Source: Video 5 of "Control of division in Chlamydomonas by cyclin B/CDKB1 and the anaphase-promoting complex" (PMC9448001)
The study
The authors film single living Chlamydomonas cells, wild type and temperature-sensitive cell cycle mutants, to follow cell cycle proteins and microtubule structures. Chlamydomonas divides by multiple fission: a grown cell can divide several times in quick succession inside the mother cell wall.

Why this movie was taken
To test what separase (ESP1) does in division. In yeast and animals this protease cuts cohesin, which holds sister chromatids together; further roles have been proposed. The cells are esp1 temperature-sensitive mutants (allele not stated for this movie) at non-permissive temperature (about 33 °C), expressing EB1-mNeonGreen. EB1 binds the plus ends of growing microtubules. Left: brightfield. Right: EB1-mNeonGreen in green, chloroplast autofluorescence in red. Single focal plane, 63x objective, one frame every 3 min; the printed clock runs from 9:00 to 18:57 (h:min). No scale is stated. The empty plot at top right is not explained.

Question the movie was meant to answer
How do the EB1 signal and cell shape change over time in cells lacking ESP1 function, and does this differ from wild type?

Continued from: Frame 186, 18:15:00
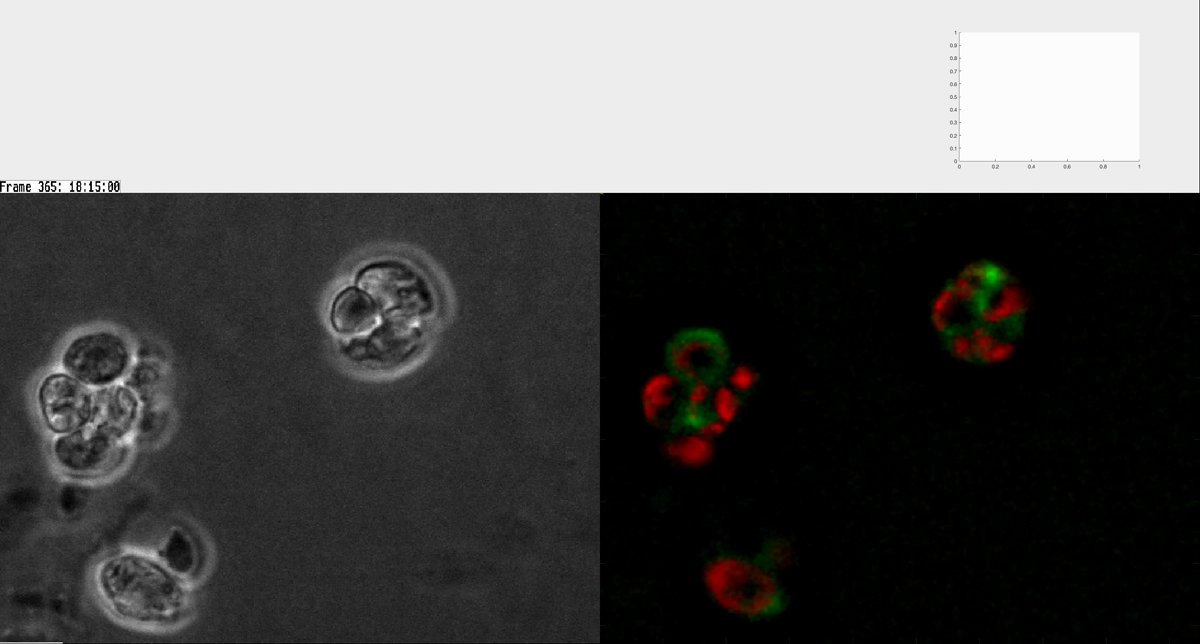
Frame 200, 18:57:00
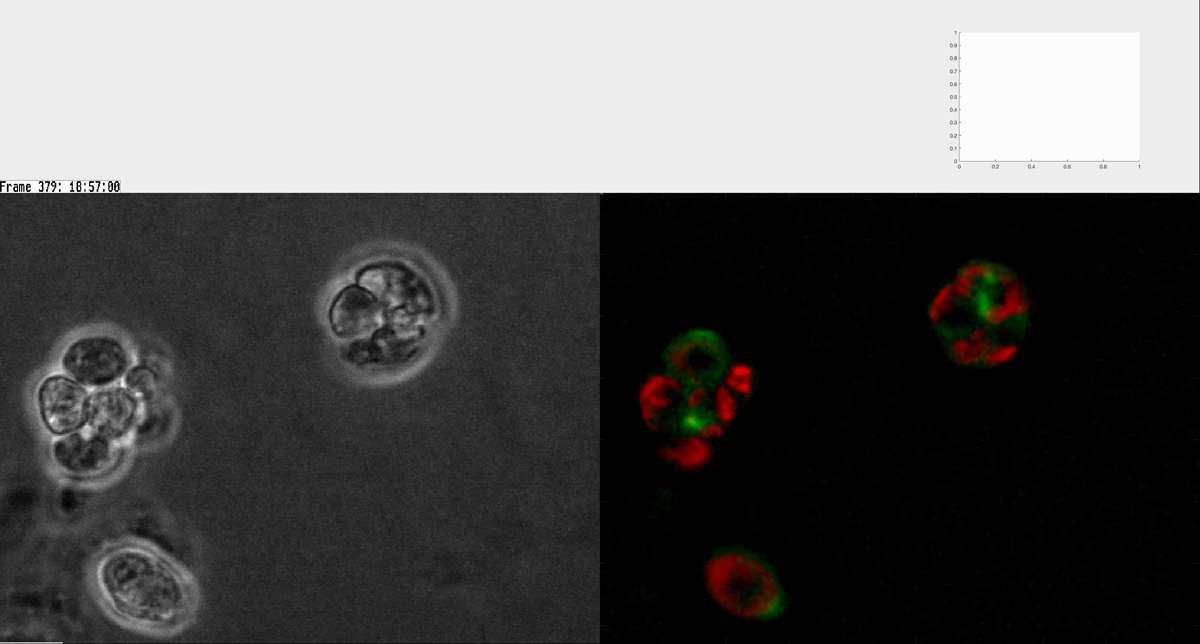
The lowest cell's second-to-last lobe shifts out of the focal plane. The dark neighbour seen at 18:15 changes shape at 18:18 as its faint chloroplast and EB1 signals vanish, and from 18:21 only a dark blur remains against the large lobe. No new body appears nearby, so unlike the two earlier losses this one is probably a roll out of focus, with lysis or release still possible. The remaining lobe keeps an EB1 cap at one end, beside its chloroplast, probably a polarised interphase array like the one before division.

The other two cells stay cleaved and clustered, with no new spindle-like mass. EB1 holds a bright focus between the left cell's lower lobes and, in the upper cell, lies more inward by 18:57.

Overall, cells with ESP1 inactivated repeatedly switched from spindle-like EB1 to furrow arrays and cleaved, so cohesin cutting probably is not needed for mitotic exit or cytokinesis. Beside the study's wild-type movie, the first round looks normal, but later spindle-like stages occupy mainly one lobe and last longer. Chromosome separation was never visible.

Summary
Chlamydomonas cells redeploy one microtubule system through interphase, mitosis and cleavage, repeating the cycle inside the mother wall. At 09:00, three esp1 cells hold EB1 at the anterior pole, where basal bodies are known to lie. Each then replaces this focus with a larger EB1 mass, probably a spindle (09:42 lowest, 10:18 upper, 11:06 left), and within about six minutes carries EB1 along a cleft between chloroplast halves. EB1 then shrinks toward the centre as clefts deepen. Second rounds start after 33 to 45 minutes (10:21, 11:00, 11:39), with the spindle-like mass mainly in one half although both halves cleave. The left cell alone enters a probable third, in one lobe, at 13:03 to 13:18, and that lobe is split by about 13:57. Afterward the lobes keep local, probably interphase EB1 arrays; later brightness swings are shared with the empty background and are not biological. The lowest cell's cluster opens: two lobes leave it at 14:57 and 16:15 and probably reappear nearby in the same frames. A third goes out of view by 18:21.

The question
Answered for EB1 and shape, not for chromosomes. Without ESP1 function, EB1 still moves from anterior pole to spindle-like mass to furrow, and cells still cleave, repeatedly: 10:15 to 10:24 (upper), 11:03 to 11:15 (left), and 10:21 to 10:45 and 11:39 to 11:57 for second rounds. Spindle-like masses last about 3 minutes in the first round, 6 to 9 in the second and 15 to 18 in the third, whereas the study's cdc27 and cdc20 mutants hold spindles for over an hour. Separase is therefore probably dispensable for mitotic exit and furrowing, assuming full inactivation, and the anaphase-promoting complex probably drives exit through other targets, such as cyclin B. No wild-type cell is in this movie, but in the study's wild-type movie at the same interval, rounds come 42 and 51 minutes apart, and one, two, then four matched spindles each fill a single frame. The first esp1 round matches this; later rounds differ in symmetry, duration and, for the third, timing (about 80 minutes). Lobes become unequal (12:54, 14:48). Spindle poles, DNA and cohesin are not visible, so failed chromosome separation is inferred, not shown.

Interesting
1. At second mitosis, the spindle-like mass occupies mainly one half in all three cells (10:21, 11:03, 11:42), yet the other half cleaves; in the left cell its furrow EB1 appears at 11:45, while the first half still holds its mass. Unseparated chromosomes may pass to one daughter, and cleavage may run on a cell-wide timer without a local spindle. In Arabidopsis, loss of separase likewise leaves cohesin on chromosomes while spore cytokinesis continues unequally (PMC3084865). Moderate confidence, given one focal plane. Test: z-stacks with labelled histone, EB1 and a spindle-pole marker, beside wild type.

2. Spindle-like stages lengthen with each round, while wild-type ones do not. Accumulating chromosomes might slow spindle assembly or exit, or trigger a weak checkpoint; in Chlamydomonas a spindle checkpoint is hard to detect and at most transient (PMC8081180). Low to moderate confidence: three cells for the second round, one lobe for the third. Test: time many cells by round, with and without a checkpoint mutation such as mad2.

3. Only the left cell, the largest mother in section, shows a third mitosis. Division number is known to scale with mother size (PMC4841777), so the others may have stopped normally. Low confidence. Test: compare division number against starting size in esp1 and wild type at 33 °C.

4. The lowest cell's lobes seem to slip out one by one, hours after division and without visible swimming. The wall may open although some daughters lack working nuclei or flagella; a wall weakened by heat or imaging is also possible. Low to moderate confidence. Test: stain DNA and flagella in released lobes, and compare hatching with wild type.

